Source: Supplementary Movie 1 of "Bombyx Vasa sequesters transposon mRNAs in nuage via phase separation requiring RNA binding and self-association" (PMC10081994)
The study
The authors use BmN4 cells, a cultured germ cell line derived from the ovary of the silkworm Bombyx mori, to study how the RNA helicase Vasa (BmVasa) assembles nuage, a non-membranous, perinuclear structure of germ cells linked to piRNA production and transposon silencing. Nuage that contains BmVasa is called Vasa bodies.

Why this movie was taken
To follow BmVasa in living cells. BmVasa fused to EGFP was expressed in BmN4 cells and imaged on a confocal microscope (63x oil objective) at room temperature; no drug or knockdown is mentioned for this movie. It is a single grey-scale panel in which brighter means more EGFP-BmVasa; there is no second marker. It is a longer version of the snapshots in Fig. 2a. Frames are 3 s apart, 68 frames (about 3.4 min), played at 7 frames per second. No clock is printed. Scale bar 2 µm.

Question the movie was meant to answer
How do the EGFP-BmVasa signals in a living cell behave over time, in position, shape, number and brightness?

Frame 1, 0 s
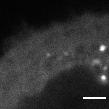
BmN4 cells keep the DEAD-box helicase BmVasa in two pools: molecules dispersed in the cytoplasm, and molecules concentrated in membraneless Vasa bodies, or nuage, around the nucleus. In work on silkworm germ cells, Vasa uses ATP-driven RNA remodelling to release cleaved transposon RNA from one PIWI protein (Siwi) so that it can be passed to Ago3, sustaining the ping-pong cycle that makes piRNAs and silences transposons. Such bodies are thought to be held together by many weak protein and RNA contacts, so they may exchange, move, fuse or dissolve; following EGFP-BmVasa live tests whether they do.

At the start, this cell already has both pools. Dispersed EGFP-BmVasa fills the cytoplasm, while the large dark region bordering it, almost certainly the nucleus, largely excludes the protein. Two compact, rounded bodies, roughly half a micrometre across, hold far more BmVasa than their surroundings; one sits at the nuclear border and the other about a micrometre or more out in the cytoplasm. A dimmer, elongated body and a small one lie between them, and faint specks sit farther along the cytoplasm. The dim ones could be smaller assemblies or bodies partly out of focus. Rounded outlines are compatible with liquid-like behaviour, but one frame, near the resolution limit, cannot show it.

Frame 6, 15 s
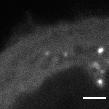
Over these 15 s the Vasa bodies keep their identity while they are carried about. Both bright bodies stay compact, similarly bright and separate, so whatever BmVasa they exchange with the cytoplasm is not visibly changing how much they hold. The perinuclear body travels roughly half a micrometre and the cytoplasmic one about half that, so they end slightly farther apart. The cell margin and nuclear border shift too, so much of this motion is probably the cell turning or changing shape; the unequal steps suggest some local jostling on top, as expected for bodies not rigidly fixed in place.

The dim elongated body is more changeable: it tilts until one end points toward its small neighbour, and their gap narrows without a clear merger. That could be a deformable assembly, a cluster of unresolved small bodies, or a change in focus. The faint specks flicker but largely persist, so no dissolution or new assembly is established.

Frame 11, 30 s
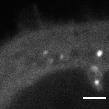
Vasa bodies keep moving within a cytoplasm that is itself being reshaped, and the dim assemblies change most. The cell margin tilts and a thin protrusion at its edge shifts by more than half a micrometre, so part of the bodies' motion is shared. The two bright bodies each move about 0.3 µm and end slightly closer together, reversing their earlier drift. That favours local jostling over steady transport, and neither clearly gains or loses BmVasa.

The dim elongated body nearly bridges to its small neighbour by 21 s, then becomes more compact and reorients, while the neighbour fades into haze by 30 s. Fusion would fit a liquid-like assembly, but the neighbour still shows as a faint patch after the contact, so dispersal or loss of focus is equally possible.

Farther along the cytoplasm, a third speck, the faintest of the group, becomes easier to see from 18 s. It was already detectable in the opening seconds and has drifted by about half a micrometre, so it is not a newly nucleated body. Its gain could be BmVasa recruitment or a drift toward the focal plane.

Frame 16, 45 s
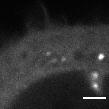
Two Vasa bodies at the nuclear border are drawing together, though they have not fused. The formerly dim assembly moves about 0.6 µm toward the perinuclear body, roughly twice the shift of its neighbours or of the nuclear border, so cell movement alone does not explain it. The centres close from about 1.2 to 0.9 µm, fastest around 36-39 s. From 39 s BmVasa signal spans the gap more strongly, but two peaks remain, so this could be optical blur as easily as a bridge of material.

The dim assembly also brightens and rounds up, while the perinuclear body loses peak intensity from 39 s, partly recovering by 45 s. BmVasa could be redistributing between them, but opposite changes in focus would look the same. A faint tail of BmVasa runs past the perinuclear body from the start of this interval. Both bodies lie in a narrow strip of cytoplasm between dark regions, perhaps a nuclear fold, which may guide their approach. Another faint patch shows briefly beside the strip at 39-42 s and is gone by 45 s, most simply by passing through focus.

The cytoplasmic body stays compact and bright, arguing against general bleaching or dissolution. The three faint specks also persist.

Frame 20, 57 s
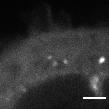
The two Vasa bodies at the nuclear border are now linked by continuous BmVasa signal, but they have not become one. The gap fills gradually: a dimmer waist is still clear at 48-54 s, with peaks about 0.8-0.9 µm apart, and only at 57 s does it become shallow as they close to about 0.65 µm. Two peaks can still be told apart. Both dim as the signal spreads along the strip, the lower one partly recovering by 57 s, with a tail past it. This fits soft bodies touching and beginning to coalesce, perhaps stretched by the narrow cytoplasm. Two bodies overlapping in depth or drifting out of focus would look similar. A liquid-like merger should next relax into a single rounded body.

The cytoplasmic body keeps its brightness and moves about 0.3 µm along with the nuclear border and cell margin, so this shift is mostly the cell's. The middle faint speck nearly vanishes at 48-51 s, then returns as a compact spot, while another appears at the nuclear border farther along from about 51 s. A dark cytoplasmic patch, probably an organelle, also fades, so movement through the focal plane may explain these changes without BmVasa assembling or dissolving.

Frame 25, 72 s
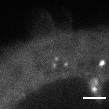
The two Vasa bodies at the nuclear border have not relaxed into one rounded body, which weakens my earlier reading of beginning coalescence. They stay linked by BmVasa signal, but their peaks move apart to about 0.9 µm by 66 s, with a dimmer waist between them, and return to about 0.7 µm by 72 s. From 66 to 69 s the lower body sharpens and brightens while the upper stays diffuse. A gain that fast without a matching loss probably reflects refocusing, perhaps with compaction, more than BmVasa transfer. Reversible contact between soft bodies, or slow fusion, remains possible.

Among the three faint cytoplasmic assemblies, the outermost travels about 0.6 µm and swings around the middle one, staying 0.6-0.7 µm away without fusing. The other two shift only about 0.2 µm, much like the bright cytoplasmic body and nuclear border, so this assembly has its own motion, probably from local diffusion or cytoplasmic flow. The bright body still holds its BmVasa steadily.

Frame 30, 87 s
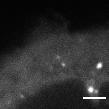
The paired Vasa bodies at the nuclear border are resolving into one dominant, rounded body. The lower body grows brighter and rounder, mostly by 81 s, while the upper fades to haze by 78 s. Coalescence or a net transfer of BmVasa would fit, and would revive the merger I had doubted. However, the upper body fades roughly in place rather than visibly flowing in, so its loss of focus while the lower body refocuses remains equally possible.

A small satellite emerges beside the dominant body, as haze from 75 s and as a distinct spot about 0.5 µm away by 87 s. No pinching-off is visible, so it may have budded or simply entered the focal plane.

Among the faint cytoplasmic assemblies, the outermost seems to hop about 0.55 µm in a single 3 s step by 75 s and then drifts part of the way back, while its neighbours barely move. Such back-and-forth steps suit a small body diffusing freely more than directed transport. A second assembly fades to a patch by 78-81 s. The hopping one and the third approach to about 0.6 µm at 84 s, then separate without fusing, so proximity alone does not commit them to merging. The bright cytoplasmic body stays steady, shifting about 0.3 µm, much like the dominant perinuclear body.

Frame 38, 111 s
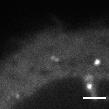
The upper Vasa body at the nuclear border has not been absorbed. It returns as a broad, rounded, dim patch by 96 s and persists about 0.75 µm from the dominant body, which weakens the coalescence reading of my last note. A body just outside the focal plane would look this way, but so would a looser assembly with less concentrated BmVasa. The dominant body dips only briefly, around 96-99 s, and is a compact, bright sphere again by 102 s. Its satellite blurs into haze by 90 s and then a short tail, so neither budding nor re-fusion is established.

The two faint cytoplasmic assemblies come together by back-and-forth steps. They close from about 0.75 to 0.55 µm by 93-96 s, part again to about 0.7 µm by 102 s, then close to about 0.4 µm by 105-108 s, with the largest step at 102-105 s. This looks like random motion ending in an encounter rather than steady attraction. They stay paired at 111 s, still as two peaks, so they may be touching or tethered but have not fused.

The bright cytoplasmic body keeps its BmVasa and shifts about 0.35 µm, much like the dominant body, as the nuclear border moves and the broad marginal protrusion narrows to a filament. Most of that motion is probably the cell's.

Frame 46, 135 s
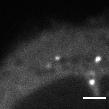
The two faint cytoplasmic Vasa bodies have probably fused. Their peaks, about 0.35 µm apart at 111 s, are still just separable at 114 s, then give way to one slightly broad spot by 120 s. It becomes compact and stays single through 135 s, with a peak about twice that of either partner and a total signal close to the two combined. Contact followed by rounding within seconds, with BmVasa pooled rather than lost, is what liquid-like coalescence predicts, although alignment in depth could mimic it at this size. Two other faint patches show nearby. One lies about 0.75 µm from the product, is strongest at 129 s and is gone by 135 s. The other, just over 1 µm away and traceable from about 120 s, is clearer at 135 s and may be the third assembly that faded earlier. A departing partner is unlikely, because the product loses no signal.

The dominant perinuclear body remains round and bright, and its upper neighbour persists about 0.75 µm away. The neighbour dims at 129-132 s and partly recovers by 135 s, so with no visible approach, passing defocus explains this better than merger. The bright cytoplasmic body stays intense and slightly oval, as it has been from early on. A speck farther along the nuclear border flickers and is lost by about 126 s, through dispersal or loss of focus.

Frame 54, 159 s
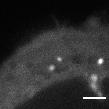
The paired Vasa bodies at the nuclear border have abruptly rejoined into one elongated assembly. The dominant body stays round and bright until 150 s. By 156 s its peak has collapsed and the upper body has brightened, with continuous BmVasa signal along the cytoplasmic strip and two peaks about 0.6 µm apart, still unrounded at 159 s. The pair's total signal hardly changes meanwhile, so BmVasa may be redistributing through contact between soft bodies. Still, the contact at 48-57 s later loosened, so the pair tilting or shifting in depth remains possible. The sharp cytoplasmic body argues against a whole-cell focus change.

The faint patch near the probably fused cytoplasmic body grows steadily into a distinct rounded body, roughly doubling in signal between 135 and 159 s, through BmVasa accumulation or refocusing. The two stay roughly 1 µm apart. The fused body remains single and keeps its signal while this one gains, so the newcomer is not a parted partner and the fusion reading holds. The speck at the nuclear border farther along reappears at 138-147 s and is lost again, which suggests passage through focus.

A rounded, BmVasa-containing protrusion, perhaps a bleb, emerges at the cell margin at about 138-144 s, showing that the cell surface is still remodelling.

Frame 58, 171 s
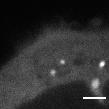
The paired Vasa bodies at the nuclear border now look as if they are coalescing. Two BmVasa peaks about 0.6 µm apart are still visible at 162 s, the upper diffuse and the lower sharper. By 165 s they give way to one continuous column, which shortens and broadens into a single oval body by 168-171 s, wider than the earlier dominant sphere and with a faint tail along the cytoplasmic strip. Joining followed by rounding is the relaxation that was missing after the 48-57 s contact, so fusion driven by surface tension gains support. The body is diffuse and not yet spherical, though, so two bodies overlapping in depth could still look like this.

The two fainter cytoplasmic bodies drift apart from about 1.0 to 1.2 µm, so they show no attraction. The bright cytoplasmic body keeps its BmVasa but stays oval. All the bodies shift 0.25-0.4 µm in broadly the same direction as the nuclear border, so most of this motion is the cell's. The marginal bleb fades, by retracting or leaving focus.

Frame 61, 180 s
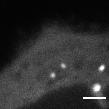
The paired Vasa bodies at the nuclear border have probably fused into one. The diffuse oval of 171 s becomes a bright, tilted ellipse by 174 s, then rounds into a compact sphere about 0.7 µm across by 180 s, with no second peak and no patch left where the upper partner used to sit. Joining by 156 s and rounding over the next 24 s or so is what a viscous liquid assembly does as surface tension minimises its outline, and it pools the partners' BmVasa. Fusion alone should enlarge a body more than concentrate it, so the strong brightening probably includes refocusing, and stacking in depth is not fully excluded. A faint tail of BmVasa remains along the cytoplasmic strip, perhaps unincorporated or out-of-focus material.

The two fainter cytoplasmic bodies stay about 1.2 µm apart, and the bright cytoplasmic body keeps its BmVasa. All the bodies move 0.25-0.35 µm in much the same direction as the nuclear border, so this motion is mostly the cell's.

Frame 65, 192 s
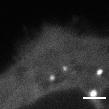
The probable fusion product at the nuclear border is holding as a single body, which strengthens the case for coalescence. It stays bright, compact and round throughout these 12 s, with no second BmVasa peak, whereas the contact at 48-57 s loosened again within about 10 s. Hidden overlap in depth is less likely but not excluded. The faint tail along the cytoplasmic strip persists, so some BmVasa remains outside the sphere.

The bright cytoplasmic body keeps its BmVasa but is still oval. It has been slightly elongated, along much the same axis, for most of the movie, and somewhat more so since about 160 s. A small, freely flowing droplet should round faster than a larger one, so this body may be two unresolved bodies in contact, or a stiffer or externally deformed assembly.

One of the fainter cytoplasmic bodies, the probable fusion product there, dims slightly by 183 s and then holds, a change too small to separate BmVasa loss from defocus. The other holds, and they stay about 1.3 µm apart. The perinuclear body moves nearly 0.6 µm and the bright cytoplasmic one about 0.4 µm, both in the direction the nuclear border shifts, so much of this is shared cell motion.

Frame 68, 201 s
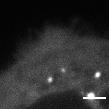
The Vasa bodies are keeping their identities to the end of the movie. The probable fusion product at the nuclear border has now stayed single and bright for about 21 s, so stable coalescence remains the best reading. The scale bar covers its lower edge by 201 s, however, so its full outline can no longer be judged. BmVasa signal still trails along the cytoplasmic strip.

A tiny, faint BmVasa speck appears at the nuclear border about 0.7 µm from this body at 198 s and is only a weak streak by 201 s. With no visible pinching-off, it is as likely to be passing through focus as budding or assembling.

The dimmer cytoplasmic body fades to haze at 195 s and sharpens again into a smaller spot by 198-201 s, but its total signal stays about a fifth lower. The sharpening points to a focus change, while the missing signal leaves some BmVasa loss possible. Its neighbour, about 1.4 µm away, is compact and slightly brighter than before. The bright cytoplasmic body remains intense and slightly oval. All four bodies shift 0.2-0.3 µm in the direction the nuclear border moves, so this motion is largely shared with the cell.

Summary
BmVasa is shared between a dispersed cytoplasmic pool and membraneless Vasa bodies. In published models, these bodies concentrate piRNA factors, and Vasa uses ATP to release cleaved transposon RNA from Siwi so that it can reach Ago3 [PMC8025031]. BmVasa lacking its disordered N-terminal region fails to form nuage in BmN4 cells [PMC8664846], so weak, multivalent protein and RNA contacts probably hold the bodies together, allowing them to move, touch and merge.

Both pools persist for the whole movie, while the cell's own movement carries all the bodies along. Two bodies at the nuclear border approach at 36-45 s and are linked by BmVasa signal at 48-57 s, but two peaks always remain and the waist between them deepens again by 66 s. One partner then dominates, with the other as a dim patch. They rejoin by 156 s, become an oval by 168-171 s and a compact, nearly round body by 180 s, and stay single to 201 s, which is probably fusion. Two faint cytoplasmic bodies meet at 105-111 s and become one by 120 s. The product holds about their combined signal and stays single to the end, also probably fusion. A separate body about 1 µm from it grows out of a faint patch first traceable at about 120 s. A bright cytoplasmic body persists throughout.

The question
The movie answers this partly. Position changes clearly: bodies shift 0.2-0.6 µm within about 15 s, mostly with the cell but also relative to one another (30-45 s, 99-111 s), and one faint body seems to hop about 0.55 µm in 3 s (72-75 s). Shape changes in the perinuclear pair, from joined to oval to round (156-180 s), while the bright cytoplasmic body is slightly oval almost throughout. Number falls by one in each probable fusion, but specks also appear and vanish. Brightness fluctuates in most bodies. The bright cytoplasmic one holds its total signal to within roughly 10%, which argues against bleaching, although display saturation at its centre could hide changes. The behaviour fits mobile, liquid-like condensates. A single focal plane cannot fully separate fusion, assembly or dissolution from movement in depth, and exchange with the cytoplasm was not measured.

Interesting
1. Contact does not always end in fusion. The same perinuclear pair closes to about 0.65 µm at 57 s and loosens by 66 s, then rounds into one body at 156-180 s. An RNA or protein surface layer, or slow material, might delay merging, or the first contact may have been overlap in depth. Confidence is moderate for the difference and low for the cause. Fast volumetric imaging with differently labelled bodies would show true contact and mixing.

2. The bright cytoplasmic body is slightly oval along much the same axis almost throughout, whereas the larger perinuclear product rounds within roughly 24 s and the small cytoplasmic pair within about 10 s. It may be stiffer, deformed by its surroundings, or an unresolved pair. Confidence is low at this size. Super-resolution imaging and FRAP of individual bodies could distinguish these.

3. Cytoplasmic bodies away from the nucleus may enlarge in two ways. One gains by probable fusion with its signal conserved, while its neighbour's signal rises several-fold and gradually from 120 to 159 s without any visible merger. The second may be recruiting BmVasa without the nuclear border, or simply coming into focus. Confidence is moderate for the fusion and low for growth. Whole-volume intensity tracking, with Siwi, Ago3 and RNA markers, would test whether such bodies grow and whether they are true nuage.

